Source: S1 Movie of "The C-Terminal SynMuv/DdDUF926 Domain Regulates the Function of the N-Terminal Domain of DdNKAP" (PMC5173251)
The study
The authors characterise DdNKAP, a nuclear, RNA-binding SR-type protein of the social amoeba Dictyostelium discoideum. They overexpress the GFP-tagged full-length protein or parts of it in the wild-type strain AX2 and examine growth, gene expression, development and cell motility.

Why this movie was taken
It is the untransformed AX2 (wild-type) control for the chemotaxis assay; companion movies show two overexpressing strains. Cells were starved in shaking phosphate buffer (5 to 6 h according to the methods) to make them aggregation competent, dissociated, diluted and placed on a glass coverslip. A glass capillary micropipette filled with 0.1 mM cAMP, the chemoattractant, enters from the right with its tip in the field. Single panel, transmitted light, 20x objective, no fluorescent marker. The methods give one image every 30 s; no clock or scale bar is visible in the first and last frames, and the pixel size is not stated.

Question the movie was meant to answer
How do starved wild-type cells behave, in shape, movement and arrangement, in the presence of a cAMP-filled micropipette?

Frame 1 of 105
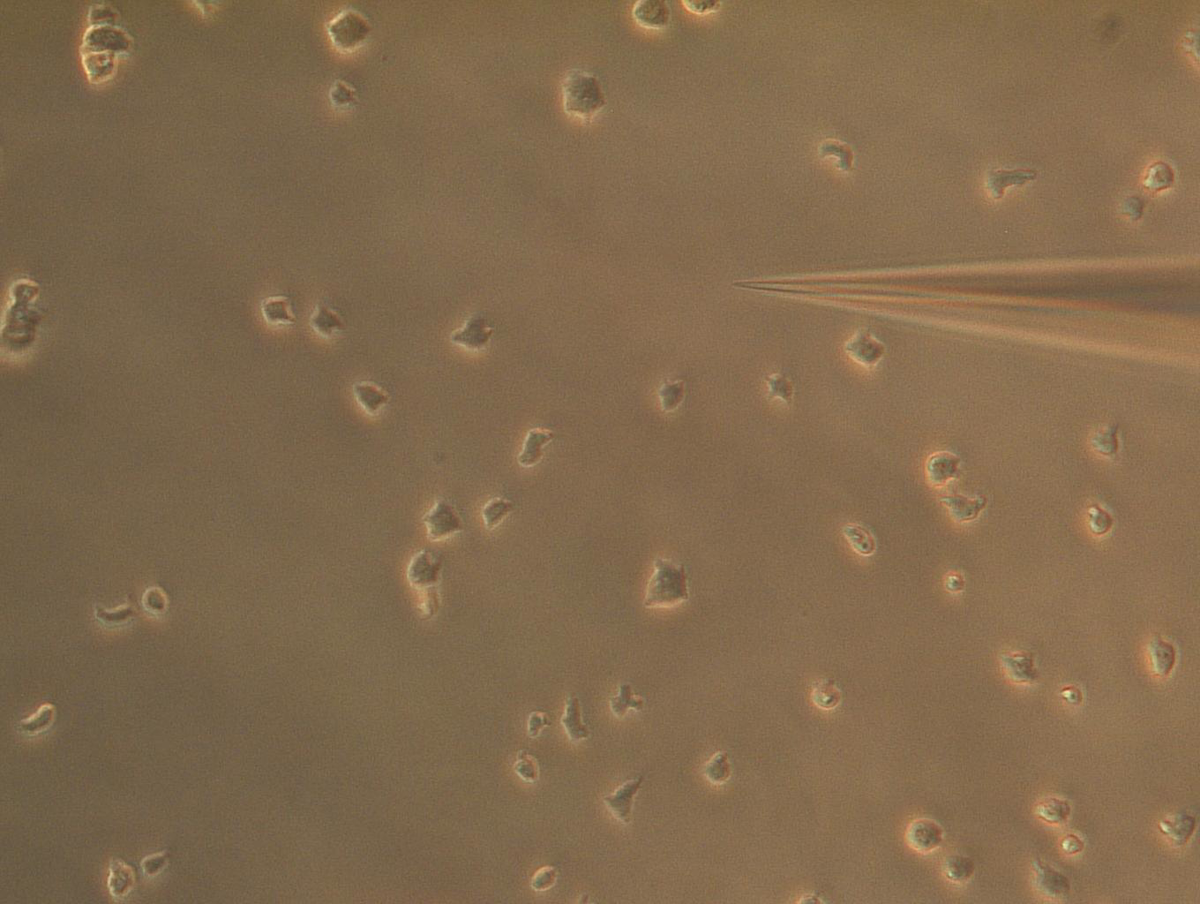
These starved AX2 amoebae have left vegetative growth and are being tested for their ability to read a cAMP gradient and gather toward its source. From other work, hours of starvation induce the cAMP receptor cAR1, adenylyl cyclase ACA, phosphodiesterase and adhesion proteins. Bound cAR1 signals through G proteins and Ras to drive actin polymerisation and a pseudopod on the up-gradient side, while myosin II contracts the rear and sides. Competent cells also release cAMP themselves, relaying the signal so that followers join head to tail in streams. The micropipette supplies an artificial aggregation centre, and this untransformed strain sets the baseline for the DdNKAP overexpressors.

At this moment the population is dispersed and not yet organised around the source. Most cells sit singly, with only a few pairs and small clumps, which probably survived dissociation or re-adhered. Many are angular or star-shaped with several short points, suggesting competing protrusions or adhesion points rather than one dominant front; others are rounded, and a few are curved or elongated. Even the cells nearest the tip share no orientation toward it, and none has gathered there. The gradient may be only just forming, or the cells may not yet have polarised; a single frame cannot tell, nor show whether they are moving.

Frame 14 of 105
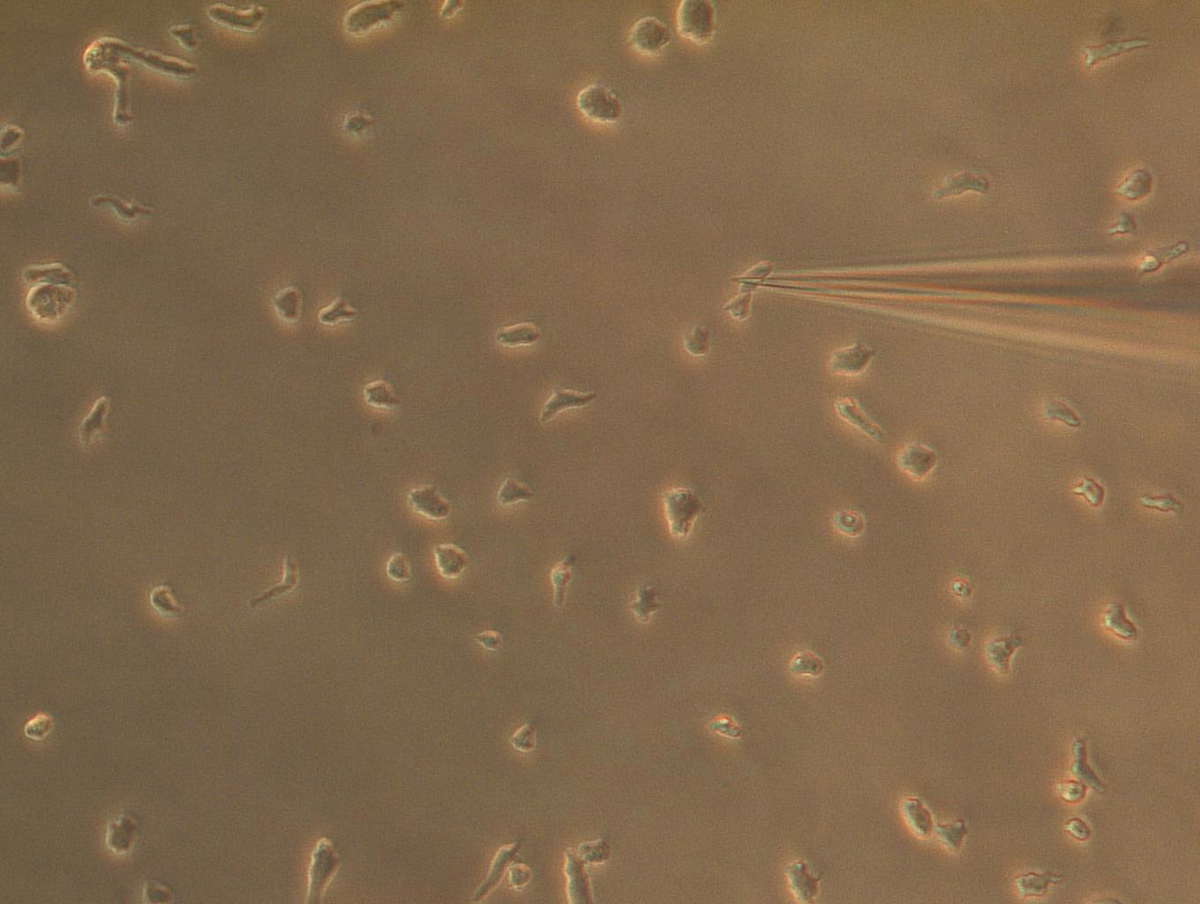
The cells are now reading the cAMP gradient, and the nearest ones have begun to gather at the source. In about 6.5 minutes, one amoeba from above the pipette and one from below travelled several body lengths to the tip, and a third is close behind. Others approach from different sides: a former pair below the pipette has separated, and both cells have advanced, the leader stretched lengthwise. This convergence argues for chemotaxis rather than drift in the fluid.

Several responders have exchanged their angular outline for an elongated one, as expected if cAR1 signalling concentrates actin assembly at one front while myosin II suppresses lateral protrusions and retracts the rear. The response is uneven: the large rounded cells or clumps above the pipette barely move, and some closer singles stay compact, probably because they differ in developmental competence or adhesion. Farther away, cells stretch out of a clump in other directions, possibly following local signals. No continuous stream has formed, so there is little visible sign of relay yet.

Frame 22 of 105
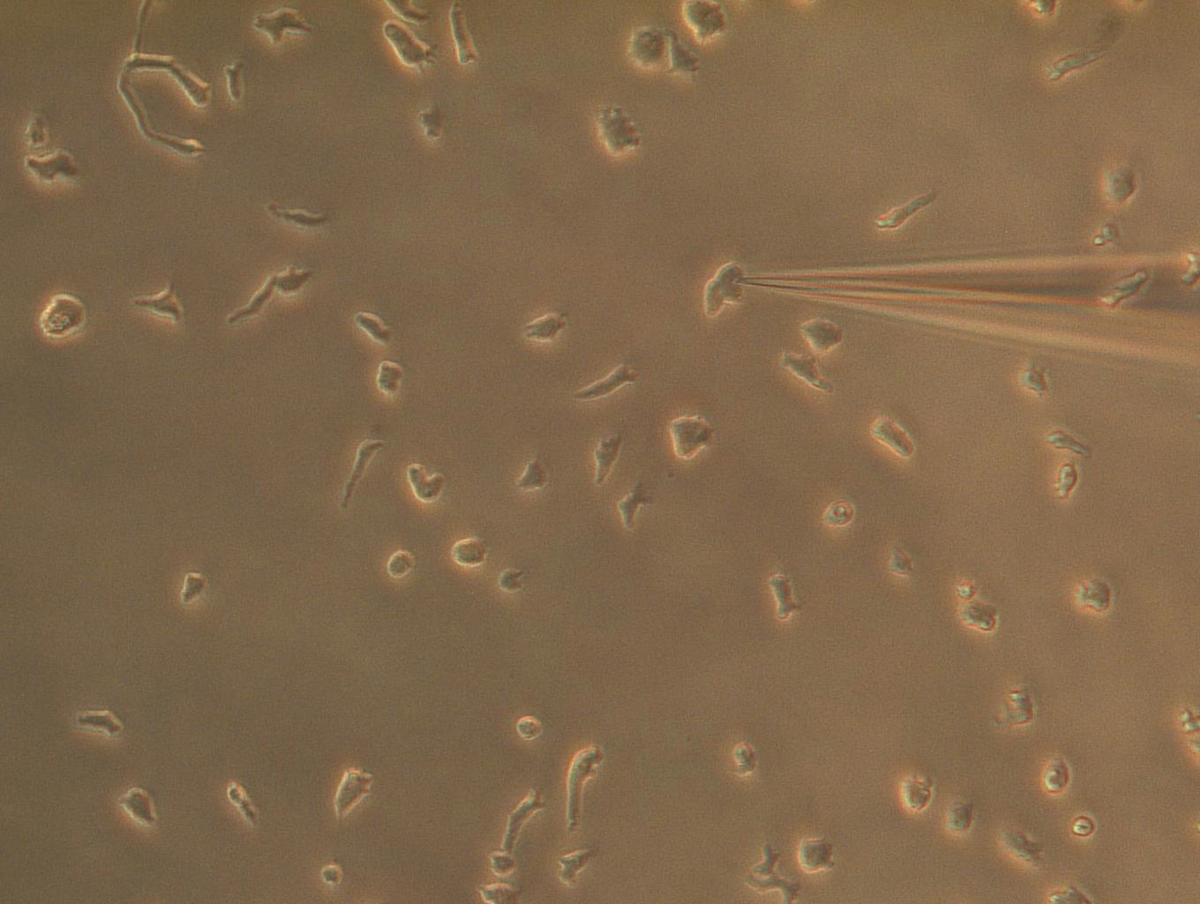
The cAMP response has spread from the cells nearest the tip to most of the visible population. Over about 4 minutes, amoebae left of, below and beside the pipette all advanced toward it, and the third early responder joined the two at the source, making a small mound. Some of the fastest are far away: one slender cell at the far left covered roughly three body lengths, while several closer, blunter cells crept. Speed therefore seems to depend on polarity and competence as well as distance.

One distant cell peeled off a rounded clump that stayed put, and another caught up with the rear of a cell ahead, forming a short head-to-tail pair. Known streaming uses cAMP released from the leader and adhesion between cells; this contact could be its start, or two cells converging on one path. The distant multicellular chain has lengthened, with two arms now curving sourceward, so its cells are probably joining the response. Small round cells remain nearly stationary.

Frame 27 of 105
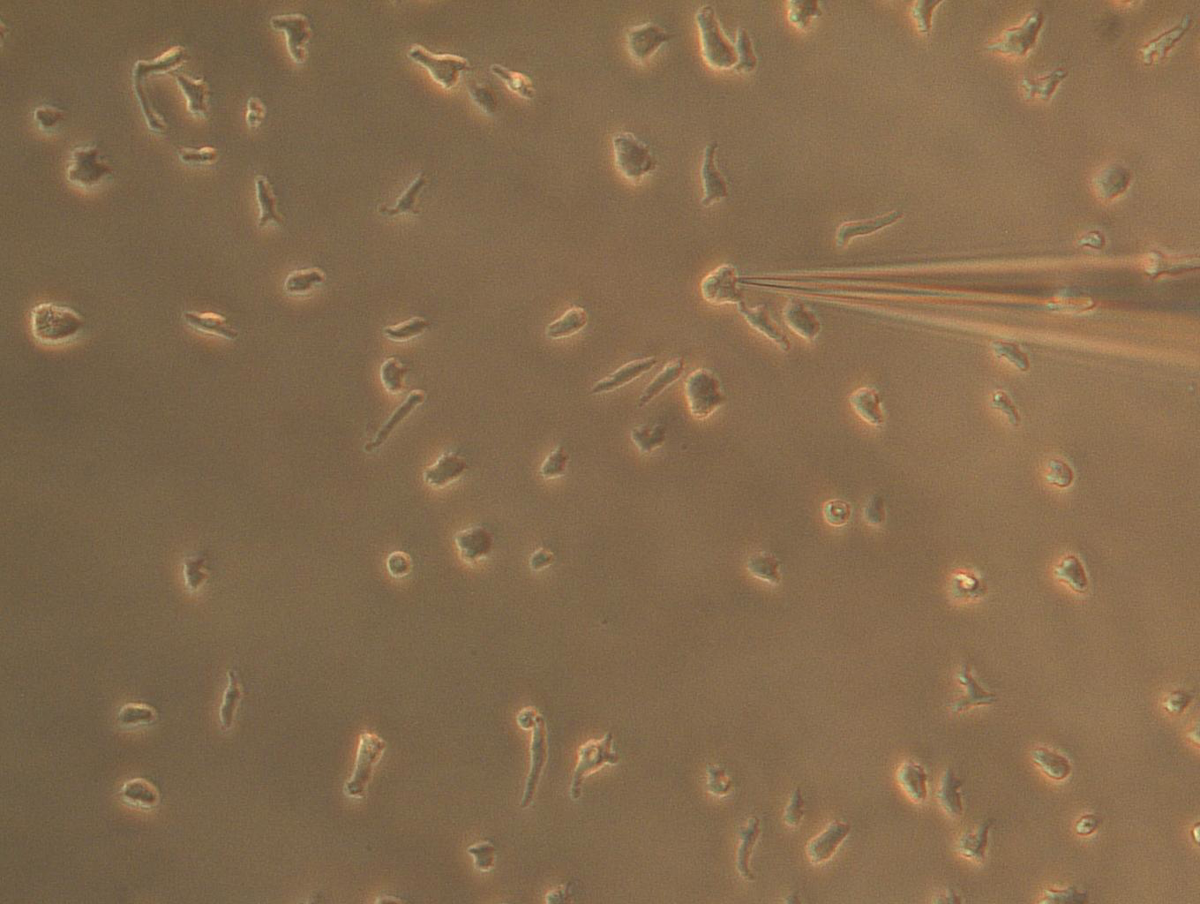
Gathering continues mainly as individual chemotaxis, with local contacts forming and breaking. Over about 2.5 minutes, an elongated cell below the pipette reached the rounded mound at the tip with its leading end, and its blunter neighbour closed in. Another cell left a clump well above the source, stretched out and moved almost straight toward it, about two body lengths. Fast, slender cells like this probably have one stable actin-rich front and a contractile myosin II rear.

Down-gradient of the mound, two slender cells now run nearly parallel beside a large, blunt cell or clump. Converging on one source could explain that alignment without relay.

The earlier head-to-tail pair did not start a stream: its cells folded together, then parted, one turning away from the direct route. The distant chain is also shedding cells, so adhesion there is reversible. What draws those cells away, the pipette gradient or neighbours' cAMP, remains unclear.

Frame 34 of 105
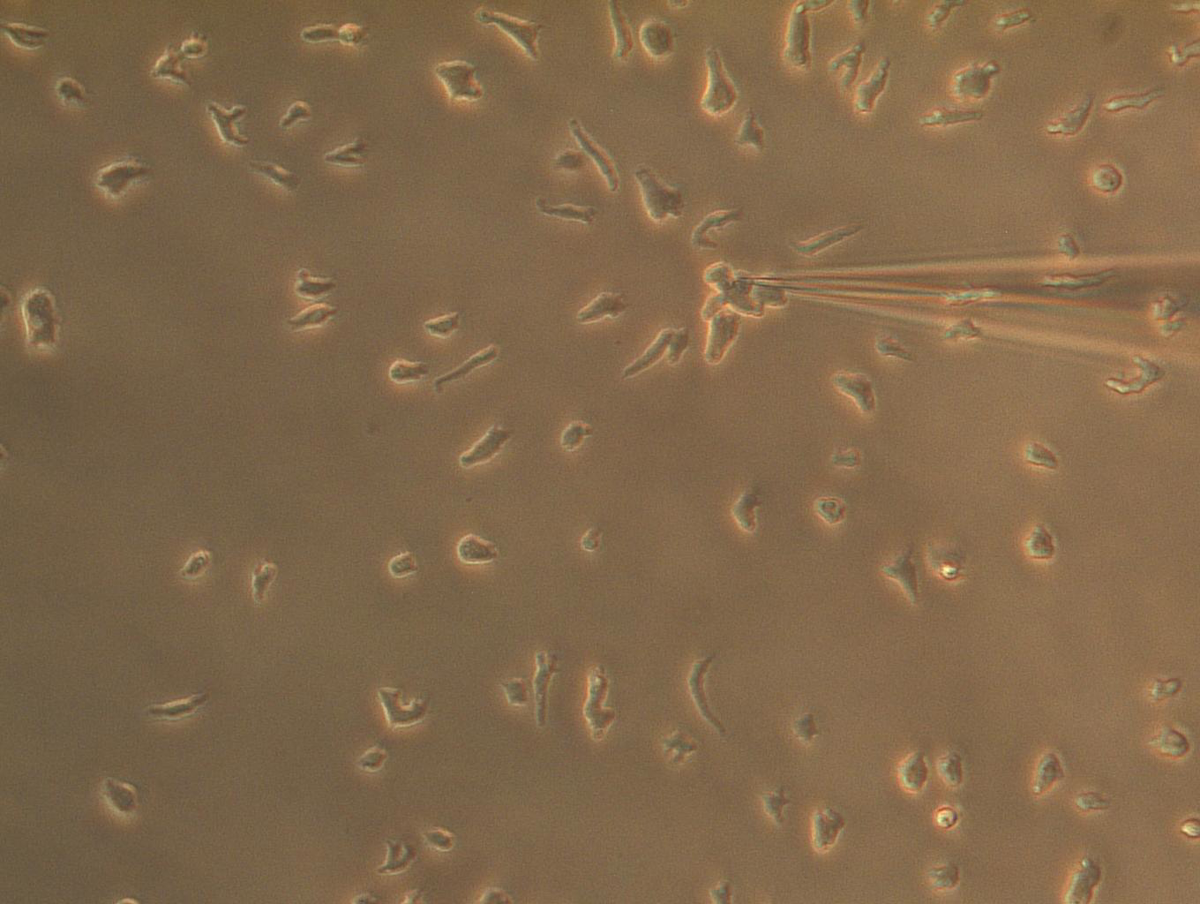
Recruitment at the source is now outpacing the earlier trickle, and the first short head-to-tail file has entered the mound. Over about 3.5 minutes, one of the two parallel slender cells ran to the mound. The large blunt body beside it lengthened and followed at the first cell's rear until it too made contact. Bluntness is therefore a reversible state, and this body probably polarised as the gradient steepened around it. Contact or cAMP from the leader may have helped, but both were heading up the same gradient, so relay remains unproven.

The two cells below the pipette have also joined. Another above the tip forked into competing pseudopods, then resolved into one curved body closer in. Cells along the pipette shaft also run tipward, one of them by about two body lengths, opposing any simple outflow. The slender cell just above the pipette advanced only slowly, so elongation alone does not ensure speed. The distant chain has dispersed into mostly single cells, several heading sourceward.

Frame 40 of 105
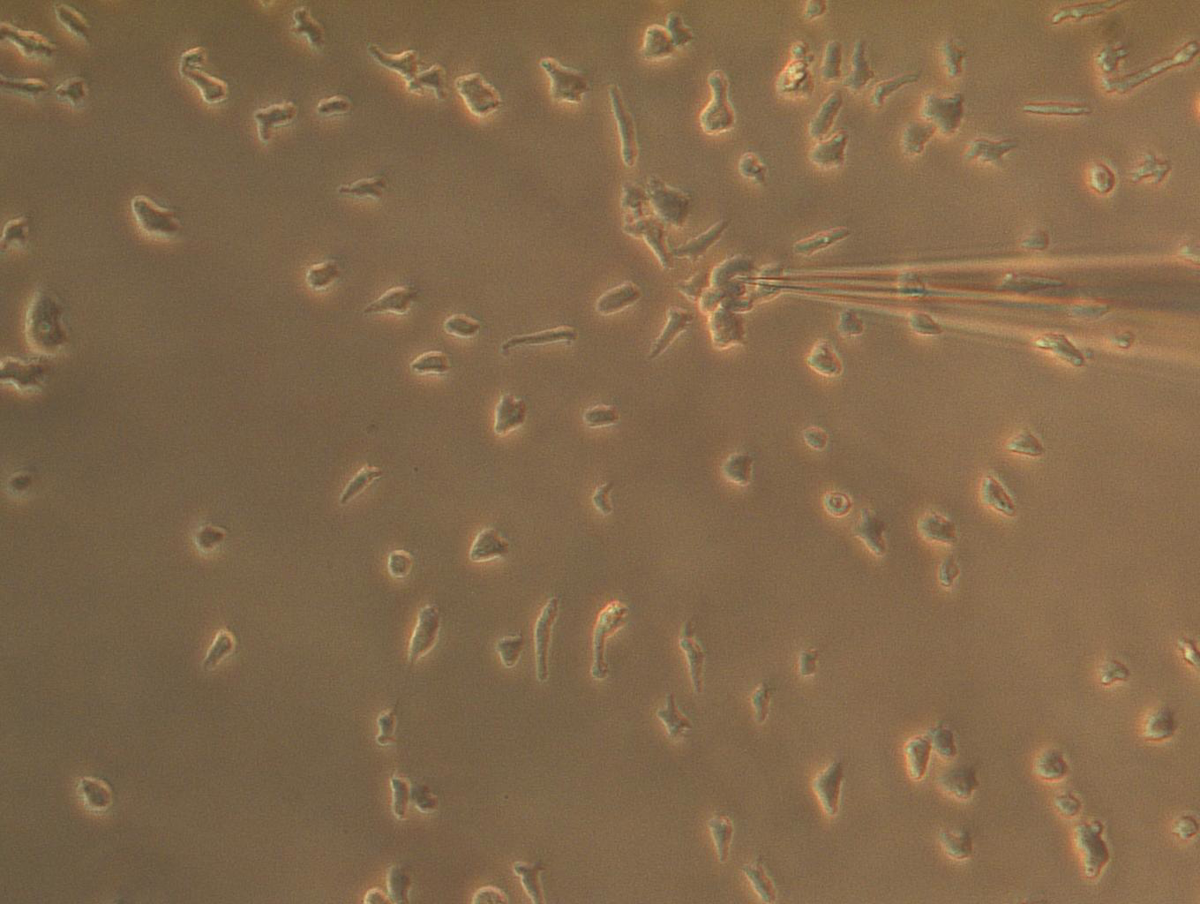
The amoebae are beginning to arrive at the source as a group. Over about 3 minutes, slender cells up and to the left of the tip converged on the blunt cell there, which hardly moved, building a loose, branching file that nearly reaches the mound. A longer cell has come down from above to its rear, heading more toward this cluster than straight at the tip. That detour is the best hint so far that neighbours attract one another, perhaps by relayed cAMP, but crowding behind a slow cell could also explain the file.

The mound itself gained little and looks more compact. Elsewhere recruitment remains individual: a small, distant cell below and to the left stretched out and ran about three body lengths nearly straight sourceward, and cells along the shaft kept advancing. Some elongated cells briefly balled up, then stretched and moved on, so polarity can collapse and re-form, probably through myosin II contraction followed by renewed actin assembly at the front. The slender cell above the pipette still barely moves.

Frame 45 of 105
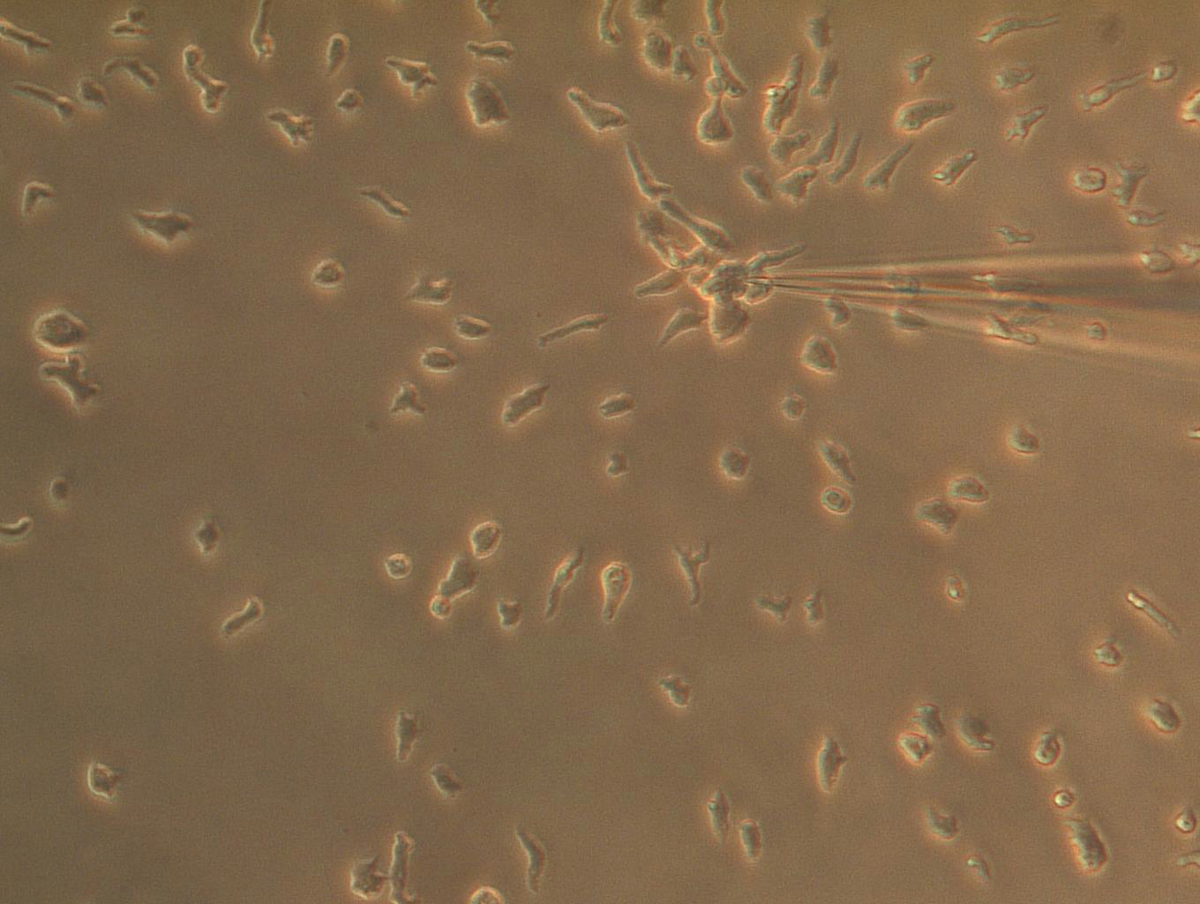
The group up and to the left of the tip has now fused with the mound, turning the loose file into a short, stream-like arm. Over about 2.5 minutes its blunt front body stretched toward the source, and the slender follower closed on its rear, nearly head to tail. Its release supports crowding behind a slow cell as part of the earlier pile-up, although cell adhesion, and perhaps relayed cAMP, may now hold the file together. The long-sluggish slender cell above the pipette has also reached the mound, as has one from the left, so slow responders can still arrive.

Farther above, cells are becoming slender and advancing in a loose, roughly parallel front; one clump there released an elongated cell. Cells entering behind a bulb-shaped amoeba now form a file, a second possible stream. Below the source, arrivals remain individual: one elongated cell slid past a stationary round neighbour without recruiting it, so contact alone does not trigger movement.

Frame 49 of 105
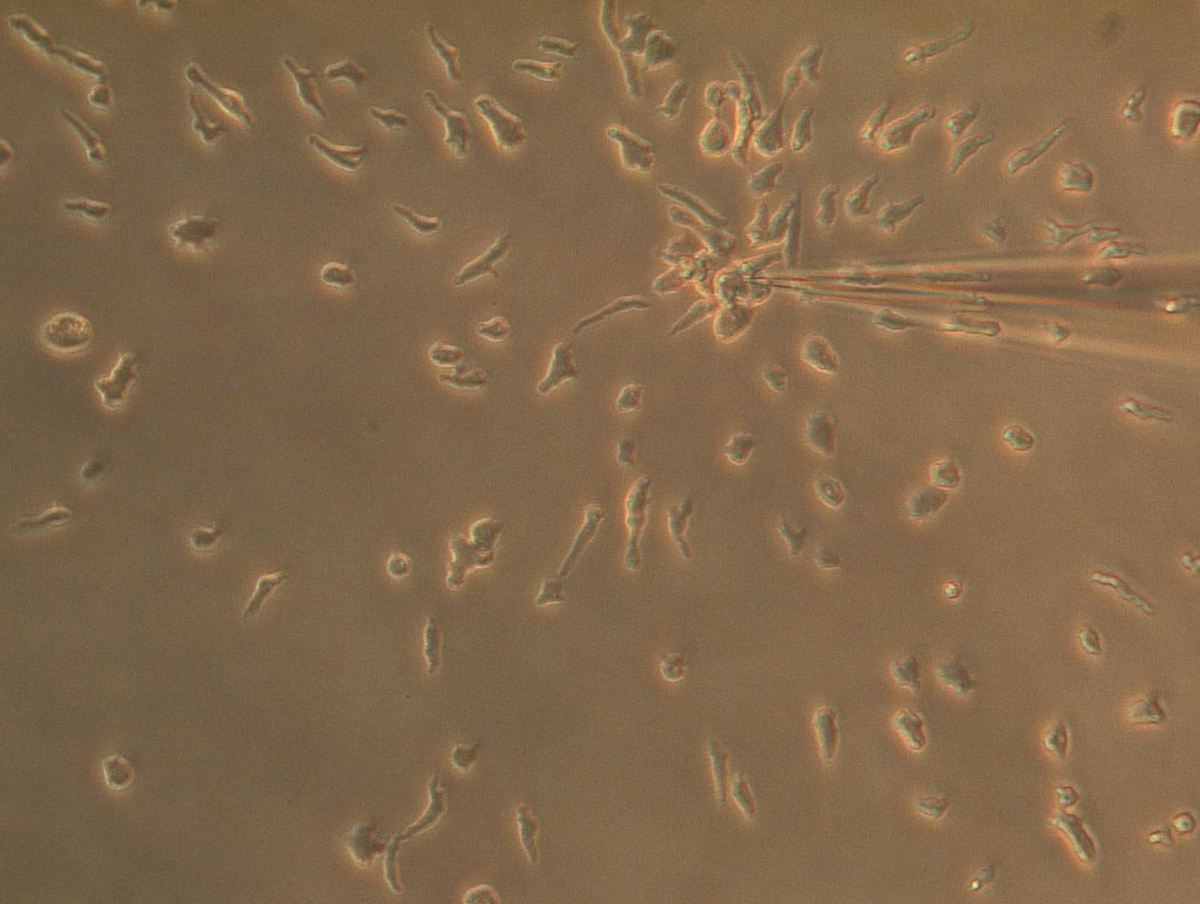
The amoebae now move and elongate in a population-wide burst, and head-to-tail following spreads beyond the first arm. Over about 2 minutes, cells outside the mound advanced sourceward about half again as fast as in the preceding interval and reached their most slender shapes so far, as expected when more cells hold one dominant actin-rich front. Either a shared rise in cAMP or the steepening response to the pipette could drive this.

The arm drew into the mound, and the leading cells of the front above the pipette elongated and reached the mound's upper edge. To its left, a slender cell stretched almost to the mound while a blunter one closed on its rear. Farther below, a small cell moved mostly sideways onto the tail of a long neighbour instead of heading straight for the tip. This detour favours local attraction, probably to cAMP released by the leader, although a chance contact kept by adhesion is possible. Short chains also formed at the far upper left and lower left.

The second possible stream now looks weaker: its bulb-shaped leader advanced little, and slender cells bunched beside it instead of filing behind. Several compact cells below the pipette barely moved, so polarity still seems to limit recruitment.

